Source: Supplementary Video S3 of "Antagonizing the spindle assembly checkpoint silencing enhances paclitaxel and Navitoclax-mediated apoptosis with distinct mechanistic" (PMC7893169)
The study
The authors use siRNA to deplete p31comet, a Mad2-binding protein involved in silencing the spindle assembly checkpoint, in human non-small cell lung cancer cells (NCI-H460). They follow single cells by time-lapse, with or without the drugs paclitaxel or Navitoclax, and score mitosis duration and cell fate.

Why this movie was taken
It is the p31comet siRNA-only condition, with no drug added, to be compared with control siRNA, drug-only and combined treatments. Imaging is differential interference contrast (DIC, greyscale, no fluorescent marker) with a 63x objective, at 37 °C and 5% CO2. It is a single panel with one frame every 10 min; the printed clock reads hours:minutes, from 00:00 to 19:30. Imaging started 24 h after transfection according to the methods (a figure legend suggests 48 h). The authors judged mitotic entry by cell rounding, and death by cell retraction and membrane blebbing. No scale bar is visible in the frames shown.

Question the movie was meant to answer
How do cells treated with p31comet siRNA go through mitosis, how long does it take, and what is their fate during the recording?

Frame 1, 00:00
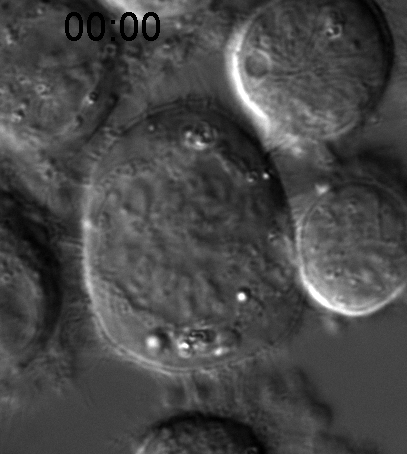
The system is a human lung cancer cell passing through mitosis, when condensed chromosomes must attach to spindle microtubules before sister chromatids separate. Work in other human cells shows that unattached kinetochores convert Mad2 to its closed form, which joins the mitotic checkpoint complex and holds Cdc20 and the APC/C inactive. Once attachment is complete, p31comet binds closed Mad2 and, with the ATPase TRIP13, helps dismantle that complex, so the APC/C can destroy securin and cyclin B1. Depleting p31comet should therefore slow checkpoint silencing and delay anaphase; the movie tests how long that delay is and whether the cell divides, slips out or dies.

The large central cell already looks to be in early mitosis. It has rounded up, leaving fine retraction fibres along its margin, and its interior is filled with short, worm-like ridges that are probably condensing chromosomes. No smooth nuclear outline or nucleolus is evident and no metaphase plate has formed, which suits late prophase or prometaphase. Refractile vesicles or droplets lie outside the chromosome region, mostly at its two ends. Because rounding preceded the recording, mitotic duration here will be a minimum. Several neighbours are round too, but DIC alone does not establish their stage. The central cell shows no blebbing.

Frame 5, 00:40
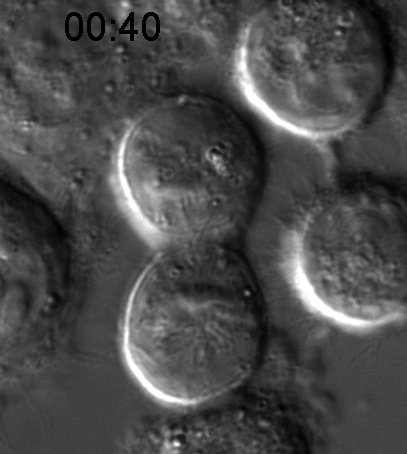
The cell satisfied its checkpoint and divided, with no sign of prolonged arrest. Its chromosomes gathered from the scattered ridges into a broad plate by 00:30, which suggests that a bipolar spindle had biorientated them. By 00:40 a compact chromosome bar lies in each daughter and a deep furrow separates them, so anaphase and most of furrow ingression fit within about ten minutes. APC/C-driven loss of securin and cyclin B1 presumably released the sisters and let RhoA-driven actomyosin constrict the equator. In the lower daughter, fibres fan out from a point on the poleward side of the chromosomes, probably organelles aligned along astral microtubules.

Rounding was still finishing at 00:00, since the oval cell became more compact and circular by 00:30; less of mitosis was therefore missed than I implied. Either p31comet knockdown is incomplete here, or remaining p31comet and parallel silencing routes suffice; the movie cannot distinguish these. The daughters show no blebbing.

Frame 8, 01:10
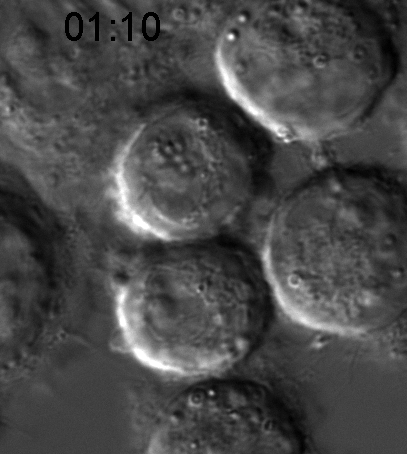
The daughters are leaving mitosis and rebuilding interphase nuclei. By 00:50 the compact chromosome bar and the fibres fanning through the lower daughter are no longer evident, which fits chromosome decondensation and astral disassembly, although a shift in focus could contribute. From 01:00 a smooth, rounded boundary encloses a more even region in the lower daughter, with granular cytoplasm displaced to one side. By 01:10 the upper daughter shows a similar curved boundary, partly overlain by vesicles. These are probably reforming nuclear envelopes: with Cdk1 activity lost, phosphatases such as PP2A-B55 typically let membranes and lamins reassemble around chromatin.

The furrow has separated the two cell bodies, but an intercellular bridge is not resolved, so abscission cannot be judged. Both daughters remain rounded, with small protrusions along one margin at 01:10, perhaps early respreading or mild postmitotic blebbing. Neither retracts or shows the widespread blebbing expected of death, so this division has so far yielded two viable-looking cells.

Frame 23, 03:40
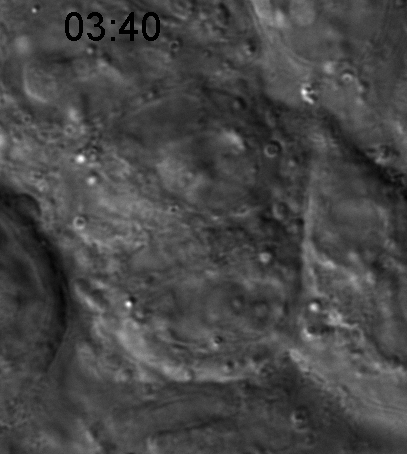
Both daughters return to interphase form, flattening and readhering rather than dying. A blunt bleb swells from the lower daughter at 01:20 and has shrunk by 01:40, as postmitotic blebs do while the cortex relaxes. The upper daughter spreads first, its steep rounded edge softening by 02:00. The lower follows between about 02:20 and 02:50, and by 03:40 both are thin, broad cells pressed against their neighbours. Loss of mitotic cortical tension, with renewed integrin adhesions and Rac-driven protrusion, probably powers this. Each daughter has a large oval nuclear region. A round body in the upper one by 01:30, and two smaller ones in the lower by 03:40, are probably nucleoli, which would suggest that ribosomal RNA synthesis has resumed.

A smooth strip and thin line lie between the daughters at 02:50 and 03:20, perhaps overlapping margins. Their border is faint by 03:40, so neither abscission nor late furrow regression can be settled here.

The two round neighbours on the right are probably sisters too, born just before the recording. A thin strand, perhaps an intercellular bridge though retraction fibres could look similar, joins them from 00:10 to about 02:10; the upper one showed a smooth nuclear region set against granular cytoplasm by 00:50, and both flatten over the same hours as the central pair. Their rounding is therefore best explained by mitotic exit. The cell below flattens too, but its earlier stage is unknown.

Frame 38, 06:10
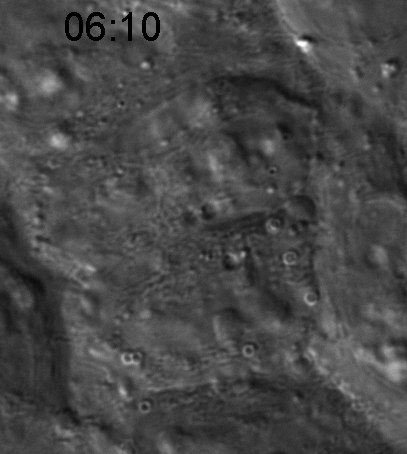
Both daughters remain in interphase, settled into a crowded sheet about five and a half hours after division. Neither rounds, retracts or blebs, so neither postmitotic death nor another mitosis has begun. A border between them becomes clearer from about 04:00 and is still evident at 06:10, running across the contact zone toward the right-hand neighbour. That makes the late furrow regression I left open unlikely, although DIC still cannot show when abscission occurred.

The upper daughter's nuclear region holds thick, irregular bodies, probably enlarging or fusing nucleoli, as expected when ribosome production resumes in G1; focus changes prevent a firm count. Fine wavy threads fill the cytoplasm between the nuclei and are probably mitochondria. Refractile vesicles change position between frames, consistent with motor-driven transport, though some may lie above the cells.

The daughters' contacts also remodel: the steep ridge against the right-hand neighbour broadens and softens, while the upper daughter's outer margin sharpens by 06:10, perhaps through ruffling or overlap.

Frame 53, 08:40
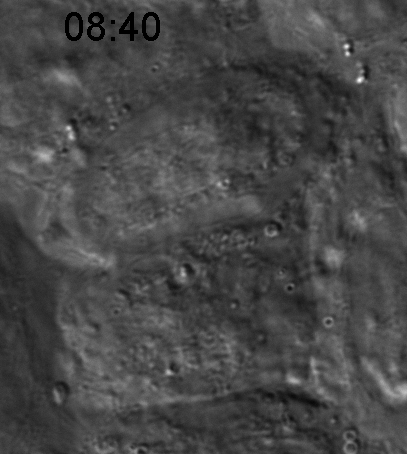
Both daughters stay in interphase, now about eight hours after division, and mainly rework their contacts with each other and their neighbours. The upper daughter takes on a smoother, oval outline from about 07:00. By 08:20 an organelle-poor strip lines its side facing its sister, probably an actin-rich lamella that excludes larger organelles and may overlap the lower cell. The border between the sisters is longer and more continuous than at 06:10, further evidence that they remained separate cells.

Granular organelles, perhaps mitochondria and vesicles, gather in the lower daughter beside that border at 06:40 and persist there in a narrower band at 08:40. From 06:20 to about 07:20 a small oval with a prominent inner body is seen repeatedly toward one end of the upper daughter, probably part of the nucleus with a nucleolus. It blurs afterwards as focus or position shifts, so my nucleolar fusion reading remains untested.

Neither daughter rounds up, retracts or blebs persistently. This one rapid division therefore still shows no delayed lethal consequence, although DIC cannot reveal DNA damage or chromosome missegregation.

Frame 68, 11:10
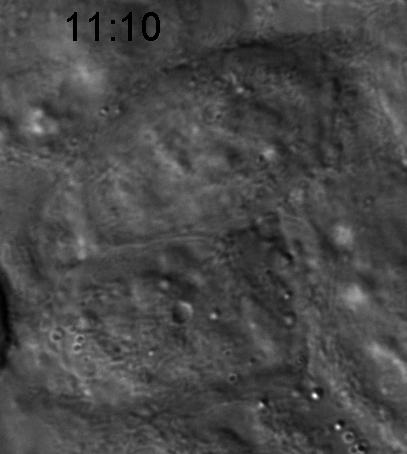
Both daughters remain in interphase about ten and a half hours after dividing, while cells around them begin to round up. Until 09:30 the lower daughter meets smooth, flat territory along a curved margin; by 09:50 that neighbour's edge is steep, and by 10:00 it is a dark, convex cell at the edge of view. The rounding neighbour probably retracted, letting the lower daughter spread outward. A smooth, organelle-poor zone there at 10:00 to 10:20 fits an Arp2/3-driven lamella, and small vesicles lie near this side by 11:10. The neighbour's arc leaves view by 10:30, and only a shallower one returns at 10:50. Mitotic rounding and division would fit that half-hour, but too little of the cell is visible to exclude detachment or movement out of view.

Above the upper daughter, rounded bodies lying out of focus appear by 09:20 and change shape between frames until about 10:30; they could be a dividing or dying cell lifted off the sheet, and they leave the upper daughter undisturbed.

The sisters' border sharpens into a fine paired line by 10:40, probably overlapping or tightly apposed membranes. One smooth round body persists in the lower daughter from 09:30, either a nucleolus or a large vacuole. Neither daughter blebs or retracts.

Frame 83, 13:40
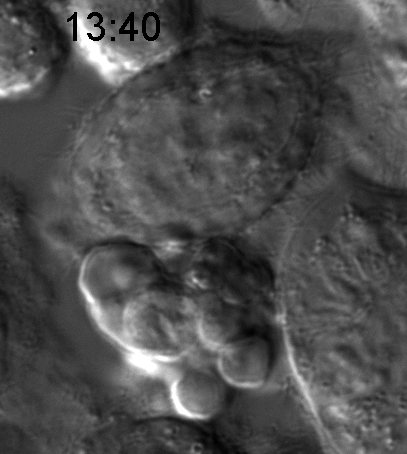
The lower daughter begins violent blebbing in interphase, about 13 hours after its birth, most likely as the start of apoptosis. At 13:20 it is still spread against its sister, with granular cytoplasm and smooth bodies that are probably nucleoli; by 13:30 it has pulled in and thrown out large, rounded blebs, and by 13:40 it is a compact cluster of them. It did not round into mitosis first, so this crisis is postmitotic. In apoptosis, caspase-3 typically cleaves ROCK1, and the resulting actomyosin contraction pulls the cell in and drives blebbing; DIC cannot confirm caspase activity. My statement that this division had no delayed lethal consequence no longer holds.

The neighbour above probably divides over the same hour. It pulls back from 12:40, is a steep dome by 13:10, and at 13:30 two smaller round cells with bare substrate between them stand in its place, about 40 to 50 minutes after it began to round. A broad band across it at 13:20 could be its metaphase plate. The neighbour below rounds by 11:40 and shows a much narrower dome by 12:10, which could also be division, mostly out of view.

The upper daughter contracts more gradually from about 12:20 into a compact oval, without blebs. Lost adhesion to its rounding neighbours, or early mitotic rounding, could explain this; no condensed chromosomes are clear.

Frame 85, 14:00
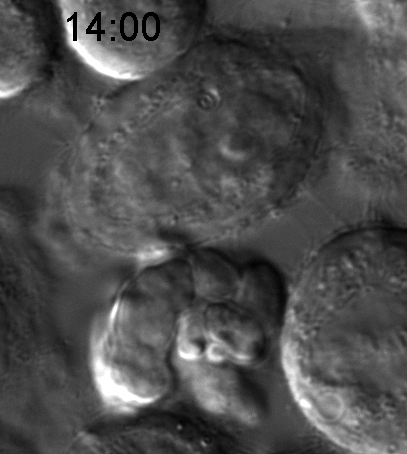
The lower daughter is still in an active, contractile phase of probable death. Its blebs are reshaped between every pair of frames, so the cortex is probably still contracting, which takes ATP and fits apoptosis better than passive necrotic swelling. By 14:00 the separate spherical blebs have given way to a large kidney-shaped lobe and smaller lobes around compact, refractile bodies. These could be condensed nuclear fragments or packed organelles, and DIC cannot tell them apart. Whether any lobe has pinched off as an apoptotic body is unclear.

The right-hand neighbour is probably entering mitosis. It is already pulling back at 13:40, filled with thread-like structures that could be mitochondria or condensing chromosomes. By 13:50 its granules ring a smooth centre, and by 14:00 it is domed, with fine retraction fibres and open substrate beside it. A faint, broad band crosses the granule-poor centre at 14:00 and may be chromosomes gathering at a plate, although much of the cell is out of view.

The upper daughter remains a compact oval without blebs. A smooth round body in it at 14:00, probably a nucleolus, would argue against the mitotic rounding I raised, since nucleoli disassemble by prometaphase.

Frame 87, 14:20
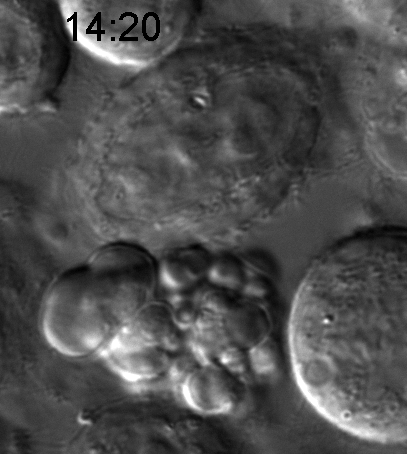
The lower daughter is breaking up its surface more finely, still by blebbing. The kidney-shaped lobe of 14:00 is gone by 14:20, replaced by a pair of large, smooth lobes on one side and about ten smaller spheres around a granular core. Blebs form where membrane tears from a weakened cortex and cytoplasmic pressure inflates it. The large lobes look organelle-poor, so fluid probably fills them faster than organelles enter, and swelling toward secondary necrosis could also contribute. Some spheres may be apoptotic bodies, but all still touch the cluster; at 14:10 most of the cell lies out of focus, so separation cannot be followed.

The right-hand neighbour stays domed with a smoother margin, about 40 to 50 minutes after it began to round. Its granules still ring a smooth centre at 14:10; by 14:20 the visible interior is more even, with faint short ridges that may be chromosomes. The granules had already cleared by 13:50, so nuclear envelope breakdown, if this is mitosis, probably happened earlier, and the change at 14:20 may be focus or chromosome movement.

The upper daughter does not bleb. The nucleolus-like body persists and a curved line, possibly the nuclear envelope, appears beside it, further favouring interphase.

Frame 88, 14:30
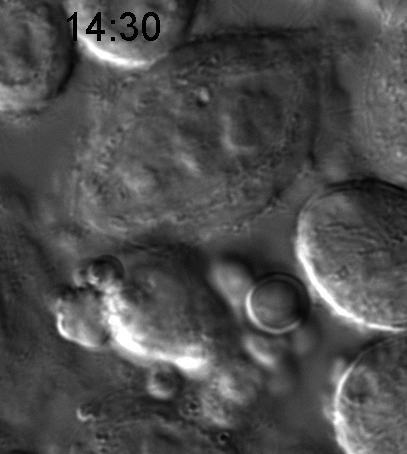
The right-hand neighbour divides. The single domed cell of 14:20 is replaced by two smaller round cells meeting at a deep cleft. The newborn cell nearer the upper daughter has about three-quarters of the parent's radius, close to what halving a sphere's volume predicts. The cleft also runs parallel to the band seen at 14:00, where a furrow should form if that band was a metaphase plate. Rounding to division took about 50 to 60 minutes, and furrowing fell within one frame, as in the central cell. Fine threads fill both cells and could be organelles aligned on astral microtubules. Small blebs on the lower cell's outer margin could be the polar blebs that relieve cortical pressure during cytokinesis. Separating chromosomes were not caught between frames, and much of the pair lies out of view.

The dying daughter's blebs rearrange again. Its cluster has become one broad mass with smaller lobes, while a smooth, organelle-poor sphere stands out on the side facing the neighbour. This may be an apoptotic body or a fluid-filled bleb still tethered out of focus.

The upper daughter is more angular, with its upper margin extended, so it may be respreading. It keeps internal nucleolus-like bodies and does not bleb, consistent with surviving in interphase.

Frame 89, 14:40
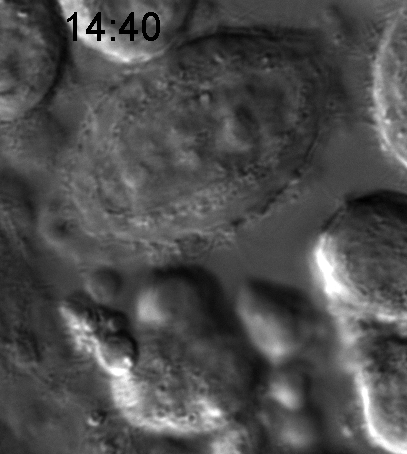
The dying daughter is still deforming and is losing contact with its living sister. Its remains shift away, opening a strip of bare substrate where the two abutted at 14:30. The smooth sphere beside it is no longer distinct, and a large, blurred, wedge-shaped lobe lies near its former place; the sphere may have fused, collapsed or left focus. The core looks granular and still carries large lobes, so blebbing persists about an hour after onset, but lysis or release of apoptotic bodies cannot be shown.

The upper daughter returns to a smooth oval without blebs, so the respreading I suggested was not sustained. Granular organelles ring a broad central region that still holds probable nucleoli, favouring interphase.

The neighbour at its upper right, already drawing back at 14:20 to 14:30, becomes steep-edged within one frame, exposing substrate beside a margin fringed with fine retraction fibres. After two nearby divisions, mitotic entry is the likeliest reading, but its chromosomes are out of view. The paired right-hand cells stay together, with flatter facing sides and material bridging their cleft, as expected of new sisters before abscission.

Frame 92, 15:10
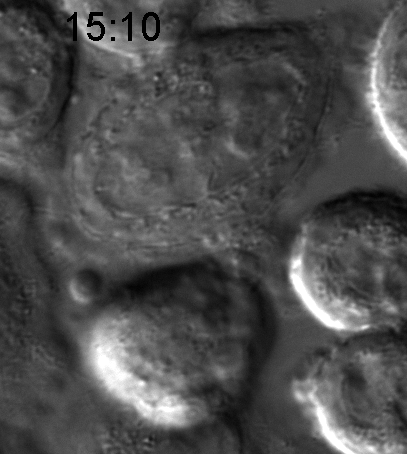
The lower daughter stops blebbing vigorously and draws its surface back into one domed body. Its large lobes still change at 14:50, but by 15:00 they have mostly merged into a rounded mass with a few small blebs, and by 15:10 its margin is nearly smooth, with one small sphere beside it. Either its cortex has re-formed beneath the blebs, which requires living actomyosin, or ATP is failing and it is swelling toward secondary necrosis. Apoptosis remains plausible, but recovery is now possible.

The right-hand sisters are leaving mitosis. Curved boundaries, probably nuclear envelopes, appear inside the upper one by 14:50 and inside both by 15:00, and the lower one keeps an enclosed region with dark bodies at 15:10, about the pace of the first division. The upper-right neighbour stays a large, steep dome fringed with retraction fibres, as a cell in mitosis would.

The upper daughter flattens and extends toward its sister. Its central region resolves into two rounded compartments, perhaps a lobed nucleus, two nuclei or overlapping cells; only the first two would suggest faulty segregation.

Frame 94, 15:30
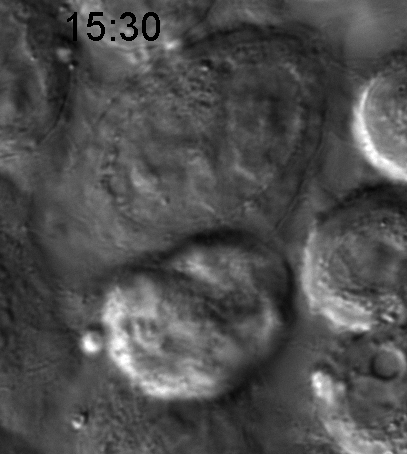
The lower daughter has not settled: its domed body keeps changing shape, but without a return of the large blebs. It draws out into an oval with small, bubble-like inclusions by 15:20, then becomes rounder by 15:30, with coarse interior ridges and an oblique groove setting off a lobe on the side facing its sister. Continuing cortical contraction would explain this, but so would a dying cell whose cytoplasm is vacuolating; with no clear nucleus and no respreading, recovery gains no support. The small sphere changes position around the cell, if it is the same one, so it is probably a shed or loosely tethered bleb.

The upper-right neighbour has probably divided. The large dome of 15:20 is replaced at 15:30 by a sphere with roughly 60 percent of its radius and open substrate where the rest stood. That comes about 50 to 60 minutes after it began to round; the second product would lie out of view, so a simple shift of the cell is not excluded.

The upper daughter stays flat and keeps its two rounded compartments, each partly bordered by granules, so a passing focus effect is less likely. The right-hand sisters progress toward interphase: the upper shows a clearer, nucleus-like oval, and the lower, whose margin softens, contains a smooth round body, perhaps a vacuole.

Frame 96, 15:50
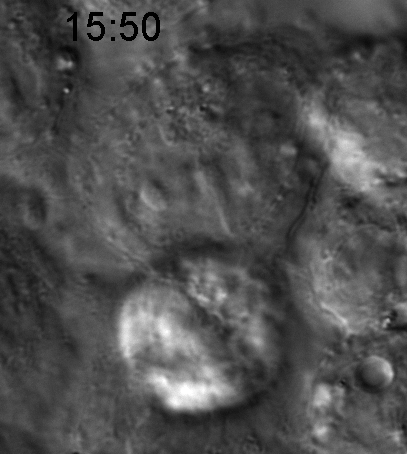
The living cells are respreading and restoring contacts, while the lower daughter alone stays rounded. The upper-right neighbour, steep-edged at 15:30, pushes against the upper daughter by 15:40. The upper cell of the presumed sister pair loses its steep margin by 15:50, as expected if cortical tension falls and adhesion returns after division. A fine paired border now separates it from the upper daughter.

The lower daughter becomes more compact, and its oblique groove separates a smoother lobe from a coarsely granular one. No plate precedes this, so local cortical contraction or collapse fits better than cytokinesis. Its small sphere lies clear of the cell at 15:40 and is gone from view at 15:50, favouring a shed bleb. Lack of respreading again favours dying over recovery.

The upper daughter's two compartments blur as it flattens, so a double nucleus gains no support; an oval nucleolus-like body remains. The sphere in the lower right-hand cell appears shaded opposite to whole cells, suggesting a fluid-filled vacuole.

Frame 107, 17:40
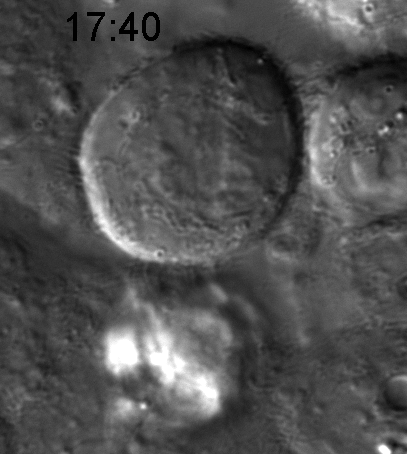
The upper daughter is probably entering mitosis about 17 hours after its birth, a plausible cycle length for a fast-growing line such as H460. It stays low and broad until 17:20, draws in at 17:30, and by 17:40 becomes a steep-edged sphere with fine retraction fibres, as expected when Cdk1 loosens adhesions and RhoA-driven tension and osmotic swelling round the cell. Its nucleolus-like body, distinct until 17:10 and faint at 17:20, is gone by 17:30, and granular organelles are left mostly near the margin. Loss of the nucleolus just as the cell rounds favours mitosis over stress-induced rounding. A faint ridged central band could be condensed chromosomes, but no plate is certain.

The lower daughter never respreads. Its grooved body breaks by 17:20 into separate refractile masses within a paler, ragged remnant, so recovery is now unlikely and fragmentation, perhaps with secondary necrosis, fits best. The sisters thus have different fates.

The upper-right neighbour is a small sphere with a nucleus-like outline at 16:00 to 16:10, carries marginal blebs around 16:20 to 17:00, and begins to flatten by 17:40, as a newborn cell leaving mitosis would. Its respreading is slower than that of the presumed right-hand sisters, which remain flat.

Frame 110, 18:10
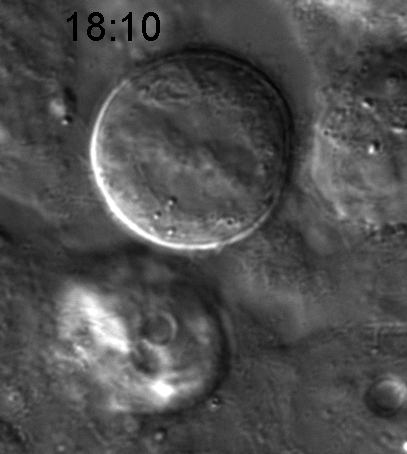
The upper daughter is in mitosis, confirming the entry I suspected at 17:40, and has aligned its chromosomes. A faint band crosses its granule-poor centre at 17:50, and by 18:00 this is a well-defined oblique bar, most likely a metaphase plate seen edge-on. The bar's change in angle suggests spindle rotation, typically powered by cortical dynein pulling on astral microtubules, although the 17:50 band may be a plate still assembling. The cell also becomes smaller in outline and more perfectly circular, as expected when cortical tension completes rounding. At 18:10 the bar is broader and blurrier, without separated chromosome masses or a furrow; tilt, focus or very early anaphase could explain that. Roughly 30 minutes after rounding, this is not yet a prolonged arrest.

The lower daughter's refractile masses disperse, and by 18:10 a broad, smooth margin and two vacuole-like bodies appear. Swelling toward secondary necrosis fits, so I overstated its fragmentation. The upper-right neighbour's margin softens as it probably respreads.

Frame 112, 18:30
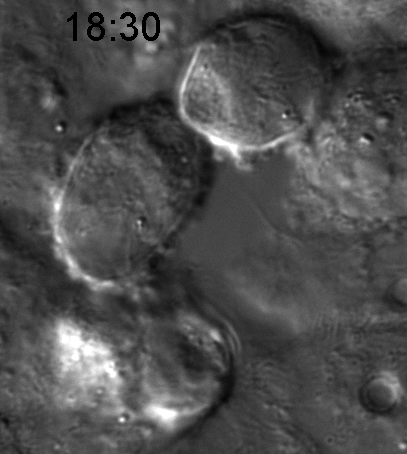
The surviving upper daughter satisfies its checkpoint and divides. By 18:20 the plate is gone and two ridged bands, probably the separated sister chromatids, flank a smooth central zone on an axis perpendicular to the old bar. That zone fits an anaphase midzone, where antiparallel microtubules typically slide spindle poles apart and position RhoA. The cell is still nearly circular then, so most furrowing happens in the next ten minutes: by 18:30 two rounded granddaughters lie along that axis, separated by a deep cleft. Their margins carry small ragged protrusions, perhaps postmitotic blebs or early respreading. Chromosome masses are not clear in either cell, and abscission and segregation accuracy cannot be judged.

Rounding to anaphase took roughly 40 to 60 minutes, so this second mitosis also shows no prolonged arrest, despite the siRNA treatment and the sister's death.

The dying lower daughter keeps its smooth dome but its vacuole-like bodies are no longer distinct by 18:30; they may have ruptured, moved or left focus. It shows no sign of recovery.

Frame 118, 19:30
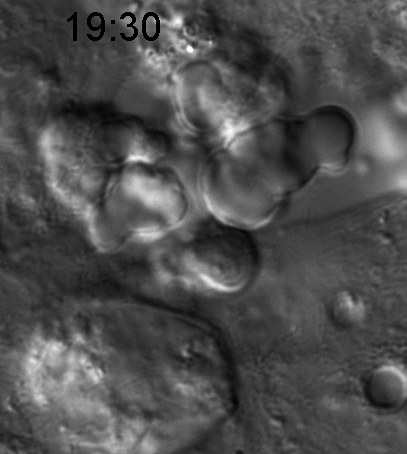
Both granddaughters reach the rebuilding of nuclei and then die, most likely by apoptosis, without having respread. Ragged blebs fringe both at 18:40 and the right one still at 18:50, while a small sphere lies beside the left one at 18:40. A rounded boundary, probably a new nuclear envelope, appears inside the left cell at 18:40 and the right one at 18:50, about the pace of the first division. By 19:10 their margins have smoothed. Between 19:10 and 19:20, about an hour after anaphase, both erupt into large lobes. By 19:30 these are smoother and organelle-poor, and a rounded body below the left cell may be a shed bleb. Speed and synchrony suggest an abrupt switch such as caspase activation, unconfirmed here; in TRAIL-treated HeLa cells, sisters mostly share their fate and die at very similar times (PMC5785974).

The upper-right neighbour, itself probably born at about 15:30 and spread again by 18:10, rounds by 19:00 and blebs by 19:10, just before them. Its crisis would also be postmitotic, nearly four hours after division. A local or imaging stress could explain three cells failing within 20 minutes, besides p31comet loss or missegregation. The lineage thus divided twice without long arrest, but all its descendants followed to the end apparently died after mitosis.

The broad, smooth cell below now looks coherent, so I may have misassigned it to the dying lower daughter; a living neighbour may have spread over the remains.

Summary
A dividing cell waits until its kinetochores attach to spindle microtubules. Checkpoint silencing, normally helped by p31comet, then frees the APC/C to trigger anaphase and mitotic exit. Here the central NCI-H460 cell, already rounding at 00:00, aligned its chromosomes by 00:30 and furrowed by 00:40. Its daughters probably rebuilt nuclei by 01:10, respread by 03:40, and stayed in interphase for hours.

From about 12:40 several neighbours rounded, and three probably divided, by 13:30, 14:30 and 15:30. The lower daughter blebbed abruptly between 13:20 and 13:30, having not entered mitosis, drew into a domed body by 15:10 and had not respread when its remains were last clear. Its death is most likely, but apoptosis is inferred from shape, and its remains cannot be followed with confidence after about 18:00. The upper daughter rounded by 17:40, formed a probable metaphase plate at 18:00, entered anaphase by 18:20 and split by 18:30. Both granddaughters began to rebuild nuclei, then erupted into large blebs between 19:10 and 19:20 and apparently died. The first division therefore yielded two postmitotic fates: delayed death, or another division followed by rapid death of both products.

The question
The movie answers it partly. The followed cells completed mitosis without prolonged arrest: at least 40 minutes in the first division (00:00 to 00:40, onset missed), and roughly 40 to 60 minutes from rounding to anaphase in the second (onset between 17:20 and 17:40, anaphase by 18:20). Three neighbours probably took about 40 to 60 minutes from rounding to division. In the study's control-siRNA clip an already rounded cell furrowed within 30 minutes, so any delay here is modest at most, though one clipped control cannot measure it. Both followed cells divided rather than slipping out or dying in mitosis. The fates were poor: blebbing began about 13 hours after division in one cell (13:30) and within about an hour in two (19:20). One field cannot show whether p31comet loss caused these deaths or how common they are. Knockdown in this cell is also unverified.

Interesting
The granddaughters blebbed within one frame of each other, an hour after anaphase, and the upper-right neighbour, probably newborn at about 15:30, blebbed one frame before them. Sisters could share inherited apoptotic regulators or division damage, but the neighbour is not their sister, so a local stress also fits. The synchrony is clear; its cause is uncertain. Caspase and H2B reporters, comparing sisters with unrelated neighbours, would test this.

The first daughters differed: one blebbed after 13 hours, the other divided at nearly 18. Unequal chromosome segregation or different DNA damage could explain this; I am fairly sure that they differed, but not of the cause. H2B imaging with p53 or 53BP1 reporters, then karyotyping, would help.

Divisions cluster. Two round neighbours at the start were probably new sisters, and about 13 to 15 hours later three nearby cells probably divided within two hours. Shared ancestry, keeping cell cycles in step, would explain this better than a general stress that makes cells round, with moderate confidence because these cells are partly out of view. Wider fields with a chromatin marker and lineage tracking would settle it.

